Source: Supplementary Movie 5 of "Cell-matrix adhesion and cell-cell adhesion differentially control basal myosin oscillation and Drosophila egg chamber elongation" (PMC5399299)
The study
The authors image the basal side of the follicular epithelium, the single cell layer surrounding the germline cysts in Drosophila egg chambers. They test what cell-matrix and cell-cell adhesion each do to the actomyosin machinery there, and to egg chamber shape, in dissected, live-cultured egg chambers.

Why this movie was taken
It is the cell-cell adhesion knockdown in a set that also includes wild-type and cell-matrix adhesion conditions. The follicle cells express E-cadherin RNAi. ROCK-GFP (green) reports the kinase ROCK; MyoII-mCherry (red) reports non-muscle myosin II through its regulatory light chain. Three panels show the same field: left, merge; middle, ROCK alone in grey; right, MyoII alone in grey. The confocal focal plane is basal, about 1 µm beneath the basal surface. One representative cell is meant to be followed; its outline is not drawn in the frames shown. Frames are 30 s apart, and the printed clock runs from 0' to 20' (minutes). Scale bar 5 µm.

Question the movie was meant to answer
Where in the basal plane of an E-cadherin RNAi follicle cell are the ROCK and myosin signals, and how do their position and intensity behave over time?

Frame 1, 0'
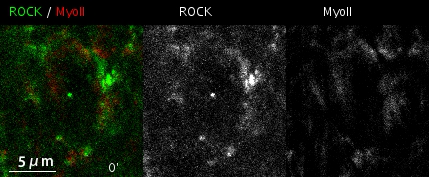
These follicle cells form a one-cell-thick epithelium around the germline. At its basal face, integrins link actin stress fibres to the basement membrane, while E-cadherin couples each cell to its neighbours. Rho1 activates ROCK, which promotes myosin II activity by phosphorylating its regulatory light chain and by inhibiting myosin phosphatase. In wild-type follicle cells at mid-oogenesis, other work shows basal myosin rising and falling over several minutes on parallel stress fibres across the medio-basal region; this pulsed tension helps elongate the egg chamber. Depleting E-cadherin tests whether cell-cell adhesion sets where and when this machinery assembles.

At the outset, ROCK and myosin are unevenly distributed, mostly around a cell-sized central area that is poor in both. Myosin II forms faint, roughly parallel streaks and patches flanking this area, probably filaments on stress fibres. ROCK is concentrated in a cluster along one flank, where myosin is comparatively weak; the stronger myosin lies beside it, so the two only partly overlap. An isolated ROCK punctum inside the area has no obvious myosin partner, and its identity is unclear. If this area is one cell's medio-basal region, its machinery is now peripheral. Without a membrane marker, some signal could belong to neighbours, and a single frame cannot distinguish lasting displacement from a low phase of oscillation.

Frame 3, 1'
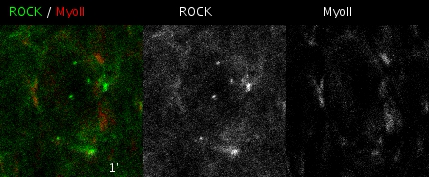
ROCK is redistributing around the edge of the myosin-poor area within a minute. Its flank cluster shrinks step by step to a small bright remnant, while a focus at one end of the area, along the fibre axis, strengthens and a diffuse ROCK haze spreads inward from it. ROCK binding to the cortex is therefore rising at one site while falling at another. In wild-type follicle cells active Rho1 at basal junctions recruits ROCK, but Rho1 level and activity there stay steady while ROCK oscillates through self-activation and phosphatase inhibition (PMC5865161), so Rho1 need not be the part that changes.

Myosin II does not simply follow. Its broad inner streak opposite the ROCK cluster fades, while a streak farther out sharpens into a narrow line and the patch beside the cluster persists. No matching myosin rise appears yet at the growing ROCK focus, as expected if myosin assembly lags behind ROCK, though one minute cannot show that. The centre remains poor in myosin, so the peripheral bias holds so far. ROCK puncta persist there, with others now visible, still without clear myosin partners. A slight focus shift could contribute to the fading, but not easily to opposite ROCK changes at two sites.

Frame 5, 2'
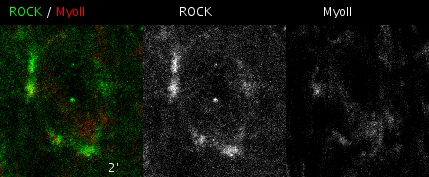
ROCK is now accumulating at several points around the myosin-poor area, so its distribution becomes a broken peripheral arc. On the flank opposite the original cluster, ROCK is faint at first, then rises sharply in the last 30 s into two elongated patches along the fibre axis. At the end of the area, the existing focus broadens and a second patch forms beside it, while the original cluster fades to a diffuse remnant. Active Rho1 at the cell edge probably recruits this ROCK, but does not explain why these sites are chosen now.

Myosin II supports a lag in one place: a diffuse myosin patch grows where the ROCK haze spread inward a minute ago, as that haze declines. Elsewhere the order differs. The newly ROCK-rich flank already had a myosin streak, which has shortened to a compact patch overlapping only one ROCK patch; the other has little myosin so far. The centre stays poor in myosin, and one ROCK punctum persists there without it.

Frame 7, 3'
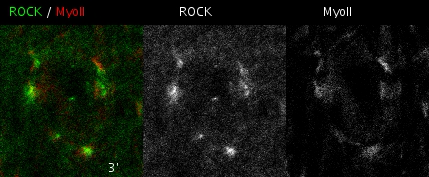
Myosin II is now building up at edge sites where ROCK rose first, which strengthens the case for a lag. At the end of the area, the larger ROCK focus compacts and peaks at 2.5', then weakens while a myosin patch gathers over it. On the flank of the original cluster, ROCK returns sharply by 2.5'; by 3' myosin has brightened into an oblique streak and a weaker patch there, beside ROCK as much as on it. That flank has thus lost and regained ROCK within about three minutes, suggesting repeated local recruitment rather than a fixed scaffold.

ROCK does not predict myosin everywhere. On the opposite flank, one ROCK patch shrinks with only thin myosin nearby, while myosin at the other spreads inward and joins a dim band crossing the interior along the fibre axis. This band is probably a weak medio-basal population on stress fibres. The diffuse inner myosin near the end of the area disperses as the edge patch appears; filaments could have moved outward, or disassembled and re-formed. Beside the dim band a central zone remains myosin-poor, and the strongest signals are still peripheral.

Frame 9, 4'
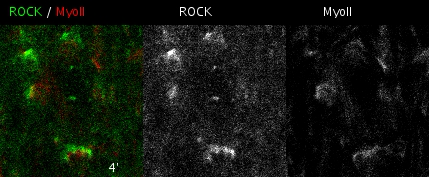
ROCK accumulation is cycling asynchronously around the cell edge, with some sites on for only a minute or two and others for longer. On the original-cluster flank, ROCK fades by 3.5' and is nearly gone by 4'; its myosin streak and patch weaken but outlast it, as expected if dephosphorylation and filament disassembly trail loss of the kinase. On the opposite flank, the ROCK patch that was shrinking flares into a bright arc with little myosin yet. Its neighbour dims while a rounded myosin patch persists on its inner side.

The end without earlier ROCK foci now joins in: a faint ROCK patch at 3.5' becomes a cap by 4', with diffuse myosin just inside it. At the other end, a new ROCK patch merges with the existing focus into an arc, and myosin spreads into a band. There, however, myosin lies on the side away from the centre, so this focus may belong to a neighbouring cell. The centre stays myosin-poor, with two ROCK puncta lacking myosin.

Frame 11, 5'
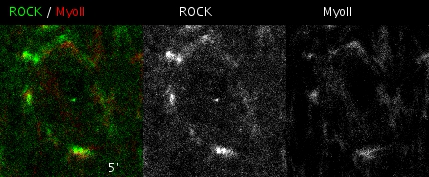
ROCK and myosin II now trace much of a continuous outline around the myosin-poor centre, strengthening the idea that this is one cell's edge. At the end that gained a ROCK cap, diffuse myosin condenses by 4.5' and forms a thin arch by 5'. Faint ROCK extends along both shoulders of the arch, and at its apex ROCK lies just outside myosin. This sequence fits ROCK-driven filament assembly just inside the cortex, though recruitment of existing filaments could look similar.

On the flank opposite the original cluster, the rounded myosin patch disperses inward by 4.5', leaving a compact spot against persistent ROCK. The neighbouring ROCK arc stays bright with little myosin, so ROCK abundance alone does not set myosin level. At the other end, ROCK becomes a smooth arc, then shortens over persistent myosin; this focus has now lasted several minutes. The centre remains myosin-poor; one ROCK punctum disappears while another persists.

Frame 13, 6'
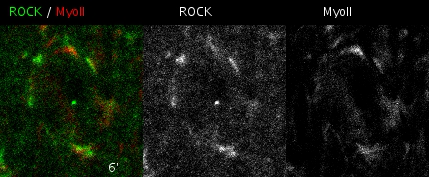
Myosin II at the recently activated end is concentrating at the arch's apex as the ROCK cap outside it fades, again consistent with myosin trailing ROCK. The arch extends along one shoulder by 5.5', then withdraws from it and brightens at the apex by 6'. Filaments may be contracting together, or disassembling at the shoulder while assembling at the apex. On the other shoulder, ROCK and myosin brighten together within the last 30 s, so any lag there is too short to resolve.

On the original-cluster flank, myosin builds into a broad patch with only diffuse, weak ROCK, so strong local ROCK is not required throughout myosin accumulation. Opposite, the ROCK arc contracts to one focus, and the neighbouring ROCK and myosin spot both weaken. At the far end, ROCK dims while myosin persists. Faint, diffuse myosin reaches part of the interior, but the strongest myosin remains peripheral; the central ROCK punctum brightens without it.

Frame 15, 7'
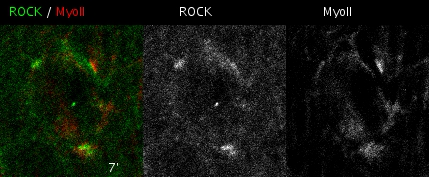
Myosin II is handing over between sites, and for once its pulse reaches well inside the cell. The compact apex accumulation disperses within 30 s into a thin arch reaching along both shoulders, so the contraction or local assembly there was brief. On the shoulder where ROCK and myosin rose together, myosin intensifies by 6.5' and stays strong while ROCK spreads into a diffuse band from the apex.

By 7' that ROCK band lies between a thin myosin line on the centre side and the bright myosin streak outside it. This probably marks two apposed cell edges, so the bright streak I assigned to this cell's shoulder may belong to its neighbour.

On the original-cluster flank, the myosin patch narrows into a branched streak as its weak ROCK fades. Near the far end, myosin gathers into a broad interior patch that roughly doubles within a minute and becomes about as strong as many edge sites. A faint ROCK haze peaks there 30 s earlier and then falls, an order like the wild-type medio-basal pulse, in which ROCK leads myosin (PMC5865161). Medio-basal assembly is therefore still possible, although most of the centre remains poor in myosin.

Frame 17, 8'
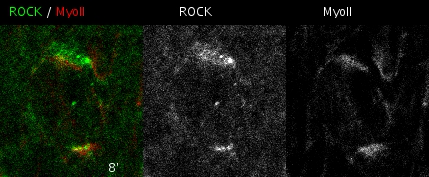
ROCK is accumulating strongly at the recently activated end, where its diffuse band becomes granular by 7.5' and much brighter by 8', most intense next to the neighbouring cell. Rho1 at the cell edge probably recruits it, and the self-activation of ROCK known from wild-type cells (PMC5865161) could amplify the burst. Myosin II also thickens from a line into an arched band by 7.5', but stays mainly on the centre-facing side, so the two rise together in adjacent zones. ROCK may sit right at the cell margin with filaments just inside, or partly in an adjoining cell.

The intense myosin streak beyond this band relaxes into a U-shaped outline, which supports assigning it to a neighbour's tip.

Elsewhere myosin is waning: the interior patch nearly disappears, showing that its inward extension was transient, and the branched streak on the original-cluster flank thins. On the opposite flank, the ROCK focus fades as faint ROCK appears farther along. The far-end focus keeps both proteins, with ROCK narrowed along the centre-facing side of the myosin. Strong signal is again peripheral, apart from the persistent central ROCK punctum.

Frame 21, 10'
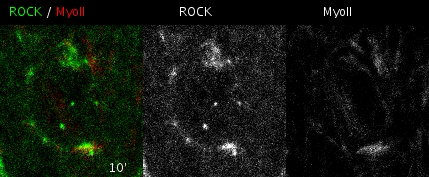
ROCK and myosin II are separating at the recently activated end: the myosin pulse ends while ROCK is still high. ROCK extends down the shoulder facing the neighbour's tip by 8.5', breaks into bright foci at 9', then largely disappears there. The remaining cap compacts, then spreads outward, away from the centre. The myosin arch that rose with this burst stays strong at 8.5', halves by 9' and is only about a third as strong by 10', although ROCK has hardly weakened. The shoulder never gains strong myosin. Here myosin leaves first, as phosphatase recruitment could cause: in wild-type cells phosphatase arrives about a minute after myosin (PMC5865161). ROCK in an adjoining cell could also make the cap look long-lived.

Inside the cell, diffuse myosin gathers into a streak along the fibre axis by 9', then weakens by 10', without a matching ROCK patch. Medio-basal fibres thus probably still recruit some myosin. A second ROCK punctum appears near the streak and persists.

On the opposite flank, ROCK forms a patch and a beaded line reaching toward the far end by 10', with thin myosin along the line. The far-end focus keeps both proteins and its ROCK brightens.

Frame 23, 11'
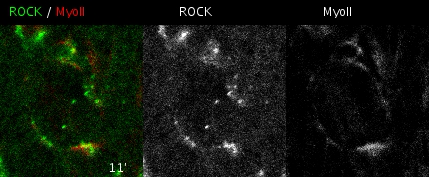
Myosin II makes a second rise at the recently activated end as ROCK declines there. By 10.5', myosin brightens in two arcs, one facing the centre and one farther out, while the ROCK cap between them shrinks; at 11' the remaining ROCK is a haze with a bright focus against the outer arc. This could be delayed filament assembly at two apposed cell edges, so the outer arc probably belongs to a neighbour.

Just beyond this end, in an adjoining cell, ROCK surges into two bright patches and myosin begins to rise with it.

ROCK also returns to the original-cluster flank, as scattered foci within the last 30 s. A thin myosin line was already there at 10.5', so myosin does not simply trail ROCK at this site. Opposite, the ROCK patch thins over a brief myosin spot and then nearly vanishes, while the beaded ROCK line brightens as its myosin weakens.

The interior myosin streak has dispersed, leaving the centre poor in myosin, with two ROCK puncta still unpartnered. The far-end focus keeps both proteins.

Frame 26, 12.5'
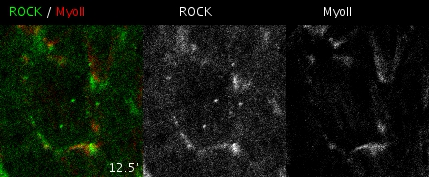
Myosin II is outlasting ROCK at the recently activated end, as expected if filaments persist briefly after the kinase leaves. ROCK there falls to a haze by 11.5' and is nearly gone by 12', while the centre-facing myosin arc compacts into a patch before weakening at 12.5'. Just beyond this end, another cell edge shows a similar order: bright ROCK fades after 11.5' as myosin strengthens.

On the original-cluster flank, the ROCK foci disperse by 11.5' as diffuse myosin appears among them. A compact ROCK patch then forms by 12', and by 12.5' myosin sharpens beside it into a V, probably the tip of a neighbouring cell, so this ROCK may lie at a shared border. Nearer the far end, a myosin spot grows with little ROCK.

At the far end, ROCK concentrates at one corner and extends faintly toward the beaded line, making a nearly continuous edge, while myosin thins into a tapered streak. The centre remains myosin-poor, its two ROCK puncta still unpartnered.

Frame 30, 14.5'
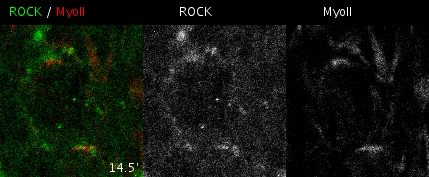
ROCK and myosin II begin another round at the recently activated end, and this time myosin does not wait for a strong ROCK burst. Myosin gathers into a compact patch by 13.5' and a bright arc by 14', while ROCK just outside is only haze. A ROCK focus then flares on the shoulder, and by 14.5' a ROCK cap again lies between two myosin arcs. Low, residual kinase activity may suffice, or existing filaments may be recruited.

At the neighbour's tip, ROCK breaks into foci around the tip at 13' and is largely gone by 14', yet myosin persists along both arms, again outlasting ROCK. The nearby myosin spot fades.

At the far end, corner ROCK peaks around 13' and declines as myosin shortens into a straight bar. The beaded ROCK line condenses, then fades, while other foci appear briefly farther along that flank; only faint, thin myosin lines the flank by 14.5'. Activation thus keeps shifting around the edge, while the centre stays myosin-poor, its two ROCK puncta unchanged.

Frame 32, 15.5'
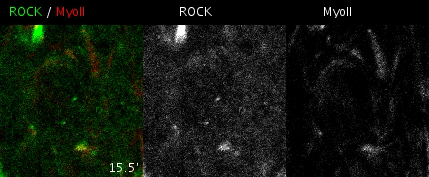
Myosin II completes a quick pulse at the recently activated end. As the ROCK cap falls to a haze by 15', the centre-facing myosin arc peaks and spreads down the shoulder toward the flank opposite the original cluster, then thins to a faint arch by 15.5'. Myosin again briefly outlasts ROCK, probably until dephosphorylation disassembles the filaments. Just beyond this end, outside the followed area, ROCK surges by 15' into an intense elongated patch. Myosin is weak along most of it, but a bright myosin focus appears on its outer part at 15.5', where the cell leaves the view, so assembly follows quickly at least there.

On the opposite flank, a compact myosin spot appears beside ROCK at 15' and weakens within 30 s while ROCK remains, so myosin can also leave first. At the far end, ROCK concentrates into one bright focus and the myosin bar shortens around it. At the neighbour's tip, the two myosin arms separate.

The centre stays myosin-poor. One ROCK punctum drifts slightly, perhaps a mobile particle rather than a cortical activation site.

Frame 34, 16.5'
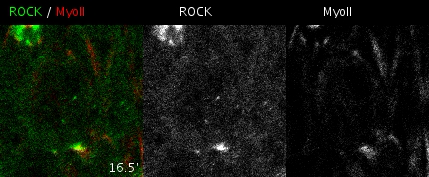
Most of the followed cell's edge is entering a quiet phase, while the far end stays active. At the recently activated end, the ROCK haze is lost by 16' and the myosin arch fades to weak traces and one shoulder spot, as expected when filaments disassemble after kinase loss. ROCK on the flank opposite the original cluster also disappears by 16', while a small focus appears nearer the far end and then dims.

At the far end, ROCK condenses into an intense focus overlapping one side of a brightening myosin patch. Toward the original-cluster flank, myosin forms a short arched band by 16.5' without a clear ROCK partner, so filaments may be recruited or retained there under weak kinase activity.

In the adjoining cell, the ROCK surge spreads sideways, and myosin peaks strongly on its outer part at 16', cut off by the limit of the view. By 16.5' ROCK forms a broken ring, that myosin has weakened, and small myosin spots mark the ring's margin, so assembly is following ROCK as it moves. The followed cell's centre remains myosin-poor, and one of its ROCK puncta is dimmer.

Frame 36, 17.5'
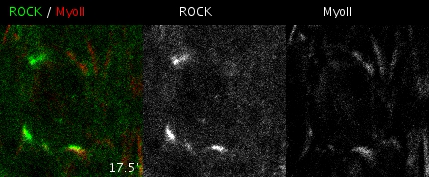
ROCK accumulation resumes around the cell edge, ending the quiet phase after only about a minute. On the flank opposite the original cluster, ROCK appears near the far end as a streak at 17' and compacts into a bright focus by 17.5', with weaker foci linking it toward the far end. A thin myosin II line then becomes visible at this focus, extending away from the followed cell, so some filaments may belong to a neighbour. On that flank's shoulder of the recently activated end, a ROCK haze condenses into a bar that still has little myosin, probably fresh ROCK recruitment before assembly.

On the other shoulder, faint ROCK roughly doubles by 17' as myosin lengthens from a spot into a streak that thickens further by 17.5', so a weak ROCK rise can accompany substantial myosin. The far-end focus keeps ROCK on the centre-facing side of myosin.

In the adjoining cell, myosin spots brighten at 17' against the ROCK that remains on one side, then fade by 17.5' as the surge collapses, a short pulse of assembly at the edge of the moving ROCK. The centre stays myosin-poor, and its brighter ROCK punctum nearly disappears.

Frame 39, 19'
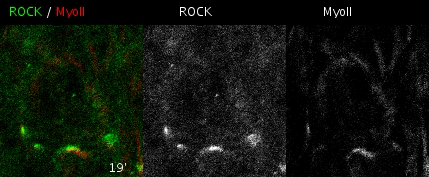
Myosin II is assembling as a faint but nearly continuous rim around the followed cell. On the shoulder of the recently activated end where I noted fresh ROCK without myosin, the ROCK bar breaks up at 18' and is nearly gone by 18.5', as a thin myosin arch spans that end. By 19' the arch continues down both flanks, with a band of diffuse ROCK along the original-cluster side. This fits myosin lagging behind ROCK, but the arch is wider than the ROCK bar, so weak kinase activity elsewhere probably contributes.

At the corner between the far end and the original-cluster flank, a ROCK haze condenses into a bright patch by 19', after the myosin band there has faded, the start of a new round of ROCK recruitment. On the opposite flank, myosin beside the ROCK focus peaks at 18', then shortens as ROCK shrinks. The far-end myosin curves into an arch facing away from the centre, supporting a neighbour's contribution.

The centre remains myosin-poor; its brighter ROCK punctum is visible again, so its earlier near-disappearance was temporary.

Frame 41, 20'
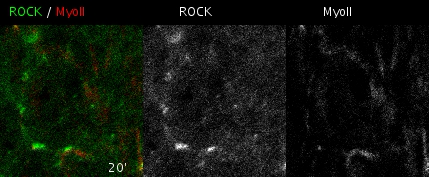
ROCK and myosin II complete a fast local pulse at the corner between the far end and the original-cluster flank. The ROCK patch is already dispersing at 19.5' as a compact myosin spot brightens at its outer edge; by 20' the spot is gone and only a faint ROCK haze is left. This is a clear short lag of about 30 s, probably brief ROCK recruitment followed by local filament assembly and disassembly. Farther up that flank, the ROCK band fades while myosin thickens into a diffuse patch, again outlasting the kinase.

On the opposite flank, the ROCK focus stretches along the edge, then resolves into separate foci reaching toward the recently activated end. Myosin there stays thin and weakens, so ROCK spreads without matching assembly yet. The rim becomes discontinuous, and the far-end myosin arch persists as its ROCK shrinks.

The centre is still myosin-poor and its ROCK punctum dims. Over 20 minutes, both proteins therefore pulse mainly around the periphery, out of step between sites. At any one site myosin usually rises with ROCK or within about 30 s of it, although their amounts match poorly and neighbours contribute to some sites.

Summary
At the basal face, Rho1 recruits and activates ROCK, which promotes myosin II assembly and contraction on integrin-anchored stress fibres; E-cadherin couples neighbouring cells. In these E-cadherin-depleted cells, ROCK and myosin repeatedly accumulated around a myosin-poor centre, each site on its own schedule. The flank rich in ROCK at 0' lost it, regained it by 2.5' and nearly lost it again by 4'; the opposite flank became active at 2' and one end at 4'. That end pulsed repeatedly, with myosin arcs at 5-6', 7.5-8.5', 10.5-11' and 14-15'. The far end stayed active almost throughout. The interior held dim, diffuse myosin for the first 10 minutes, with pulses at 7' and 9', and then almost none. Most of the edge quietened at 16-16.5', then ROCK resumed by 17.5', and a thin myosin rim formed by 19' and broke up by 20'. At most active sites myosin rose with ROCK or about 30 s after it, clearly so in the corner pulse at 19-20'; in wild-type medio-basal pulses ROCK leads by about a minute, while Rho1 at the junctions stays steady (PMC5865161). ROCK self-activation, phosphatase and filament turnover probably shape these pulses; nothing in this movie reports Rho1.

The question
The movie answers most of it for this cell. ROCK and strong myosin lie mainly at the periphery of the followed area, as patches, arcs and thin lines, leaving the centre poor in myosin (0', 4', 10', 15.5', 20'). Their positions shift around the edge and intensity at most sites rises and falls within one to a few minutes, asynchronously; the far-end focus lasts much longer. Interior myosin is mostly weak but briefly matches many edge sites at 7'. ROCK and myosin are often adjacent rather than coincident, though moderately correlated in time at each site. The companion wild-type movies differ: myosin forms broad bands or fills the base inside the E-cadherin outline, and a central ROCK burst accompanies its rise. A review summarising the source study likewise reports stress fibres relocating to the basal junctional cortex when E-cadherin is reduced (PMC7961075). No membrane marker or drawn outline separates this cell's edge from its neighbours', and one cell per condition cannot by itself show how general the difference is.

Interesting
Two ROCK puncta sit in the centre without myosin partners. One is followed from 0' and drifts only about 1 µm before dimming after 17'; the other appears at 9' and fades slowly. They could be vesicles or ROCK aggregates rather than active cortex. I am confident they lack obvious myosin, but unsure what they are. Co-imaging endosome markers, a Rho1 activity sensor and endogenously tagged ROCK would test this.

ROCK amount poorly predicts myosin amount, even though their timing is related. A bright ROCK arc at 4-5' carried little myosin; at 9-10' myosin fell to about a third of its peak under ROCK that had hardly weakened; a myosin patch formed at 13.5' over ROCK haze. Phosphatase activity or stress-fibre supply may limit assembly. I am moderately sure, since the focal plane is thin. Optogenetic Rho1 activation with phospho-myosin staining and an actin marker would test it.

ROCK repeatedly lies between two myosin arcs (7', 11', 14.5'), suggesting a shared border at which two cells assemble myosin together. The arrangement is clear, but its cellular assignment is tentative. Membrane labelling, with ROCK and myosin tagged in mosaic clones, would show which cell supplies each signal.

